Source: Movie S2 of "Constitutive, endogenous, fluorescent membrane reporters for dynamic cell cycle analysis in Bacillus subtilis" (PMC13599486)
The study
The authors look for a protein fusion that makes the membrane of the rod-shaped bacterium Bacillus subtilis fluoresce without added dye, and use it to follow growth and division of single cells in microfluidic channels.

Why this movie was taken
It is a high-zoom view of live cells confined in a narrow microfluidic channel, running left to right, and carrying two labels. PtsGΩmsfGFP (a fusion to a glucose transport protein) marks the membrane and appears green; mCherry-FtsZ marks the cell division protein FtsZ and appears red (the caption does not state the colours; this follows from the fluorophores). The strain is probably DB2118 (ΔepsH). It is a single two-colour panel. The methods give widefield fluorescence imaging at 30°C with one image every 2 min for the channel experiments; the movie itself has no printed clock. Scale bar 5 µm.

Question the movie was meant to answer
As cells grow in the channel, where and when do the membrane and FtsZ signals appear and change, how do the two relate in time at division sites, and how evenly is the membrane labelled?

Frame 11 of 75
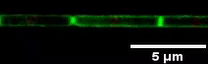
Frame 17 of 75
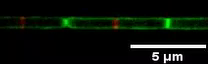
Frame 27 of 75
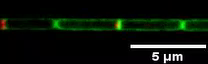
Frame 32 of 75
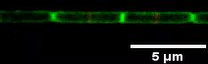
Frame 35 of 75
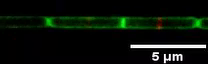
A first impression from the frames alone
Birth length falls every generation because cells divide sooner than they double, in an adder-like relaxation. Seen: lengths estimated between septa at FtsZ loss are about 5.5 µm for the central cell (near frame 9), about 4.4 µm for each of its daughters (near frame 30), and about 4.0 and 3.5 µm for the leader's daughters (frame 56). The laggard's visible daughter is about 4.0 µm (frame 62). The central cell divided after about 42 min and the leader after about 52 min, while length doubling took about 60 to 70 min. Length added between divisions was similar, at about 3.3 µm for the central cell and 3.1 µm for the leader. Established: a constant-added-length (adder) rule halves a size deviation at each division. Inference: the lineage began unusually long and is relaxing by adding constant length, rather than dividing at a fixed length. The notes record the lengths but not this trend. A shift in growth conditions or light stress could also shrink cells.

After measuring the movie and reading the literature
Long-born bacteria return to normal size
In these channels all 9 tracked Bacillus subtilis cells that were born long divided before doubling and left shorter daughters, while short-born cells showed no such trend, which fits the already published rule that cells add about the same length per cycle.

The first reader saw one lineage get shorter at birth each generation and proposed that it began long and relaxes by adding constant length. The shortening is real. The proposed rule fits, within limits, and is already published.

The limits come first. Movie S2 has only three cycles, one extrapolated, and no movie has a low-light control. The test in Movie S1 rests on timing division by loss of FtsZ. Timing by green plateau gave a noisy slope of 0.39 (interval -0.57 to 1.75), which does not decide and does not favour the reading.

In Movie S2, under one timing rule, the central cell grows from 5.56 to 8.56 µm in 38 min. The leader grows from 4.33 to 7.42 µm in 54 min and the laggard from 4.23 to an extrapolated 7.78 µm in 58 min. Added lengths are 3.0, 3.1 and about 3.55 µm. All three divide before doubling, which takes 62-67 min. The reader timed the laggard later, when added length would be 4.1 µm, so near-equality depends on the rule.

Movie S1 gave 31 complete cycles in four lanes; none of the 31 was flagged for a missed septum. Long-born cells have shorter cycles (r = -0.63). Added length averages 4.06 ± 0.89 µm with slope -0.21 against birth length, interval -0.62 to 0.21. Simulated timers give +0.94 and strict sizers -1.0; a weak sizer is not excluded. Nine of 9 long-born cells divided before doubling and left shorter daughters on average. Among short-born cells this was 5 of 11, and over all cells only 19 of 31 divided before doubling. "Falls every generation" is therefore true of long starters only. Resampled by mother, daughter size follows mother size with slope 0.38 (0.15-0.62), which includes the adder's 0.5.

The main rival is shrinkage of every cell through light or adaptation. Raw birth length does fall with time in three of four lanes. Once mother length is included, time has no detectable effect, so this is at most a small contributor. The molecular cause is untested.

The source paper's text gives only mean length and division time. Supplementary Fig. S4 has no size analysis. Fig. 4 could not be opened; its legend concerns intensities. The same plots and conclusion, in the same species with a membrane marker in microfluidic channels, are in PMC6813450, and PMC6918070 treats the rule as established. What remains is a small repeat with FtsZ loss as the clock.

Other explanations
All cells shrinking through light or changing conditions: about 12 % as main cause, perhaps a small contributor. For: birth length falls with frame in S1 (r = -0.40, n = 110; lanes 1, 2 and 3, not lane 0). The methods give about 2 h of acclimation, and the group's earlier paper describes roughly 3 h of adjustment at 37°C, so adaptation could still be running. Against: once the mother's length is included, frame adds nothing detectable to daughter length (0.0016 µm per frame, CI -0.0055 to 0.0075); 6 of 11 short mothers had daughters no shorter than themselves; growth in Movie S2 is steady.
Weak sizer, between adder and sizer: about 10 %; inside the S1 interval. A strict sizer is outside it under FtsZ timing.
Timer: about 2 %; outside the FtsZ-timed interval, not excluded by the green-timed one; cycles of 38, 54 and 58 min in Movie S2 also speak against it.
Tracking or scale artefact: about 1 %; smooth growth curves and 0 of 31 cycles flagged.
Regression to the mean follows from any homeostatic rule, so the fall alone is not proof of an adder.

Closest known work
Nearest, opened: PMC6813450. B. subtilis in microfluidic channels at 32°C with a membrane-GFP marker; plots birth length against cycle time, added length, and mother against daughter birth length, and models convergence over generations. Consistent with adder in both media (sizer also fits in slow medium). Same organism, method and result; differs in strain, medium and the lack of FtsZ timing. Nothing of general interest is left as new: only a repeat in this strain with FtsZ loss as the division clock.
PMC6918070 (opened at the word adder): treats the B. subtilis adder as established, by accumulation of division proteins to a threshold.
PMC7078482 (opened at keywords): group's earlier microfluidic FtsZ study at 37°C; discusses the adder as FtsZ accumulation.
PMC8594374 (not opened; abstract seen): compares adder models.

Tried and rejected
First S1 kymographs lost the lanes to stage jitter; redone with per-frame lane fitting. One spurious S1 cell (born 14.3 µm, 6-min cycle) removed: slope -0.31 with it (32 cells), -0.21 without (31 cells). Green-plateau timing: slope 0.39, too noisy to decide, and not in favour. Cells born before frame 95: slope -0.32 (CI -0.76 to 0.17). Joint fit with frame: slope -0.26 for all cells, -0.43 for those born before frame 95, leaning towards sizer. S1/S2 jitter match: best r 0.27, no evidence of shared frames, though not a proof of independence. Missed-septum check: 0 of 31 flagged.

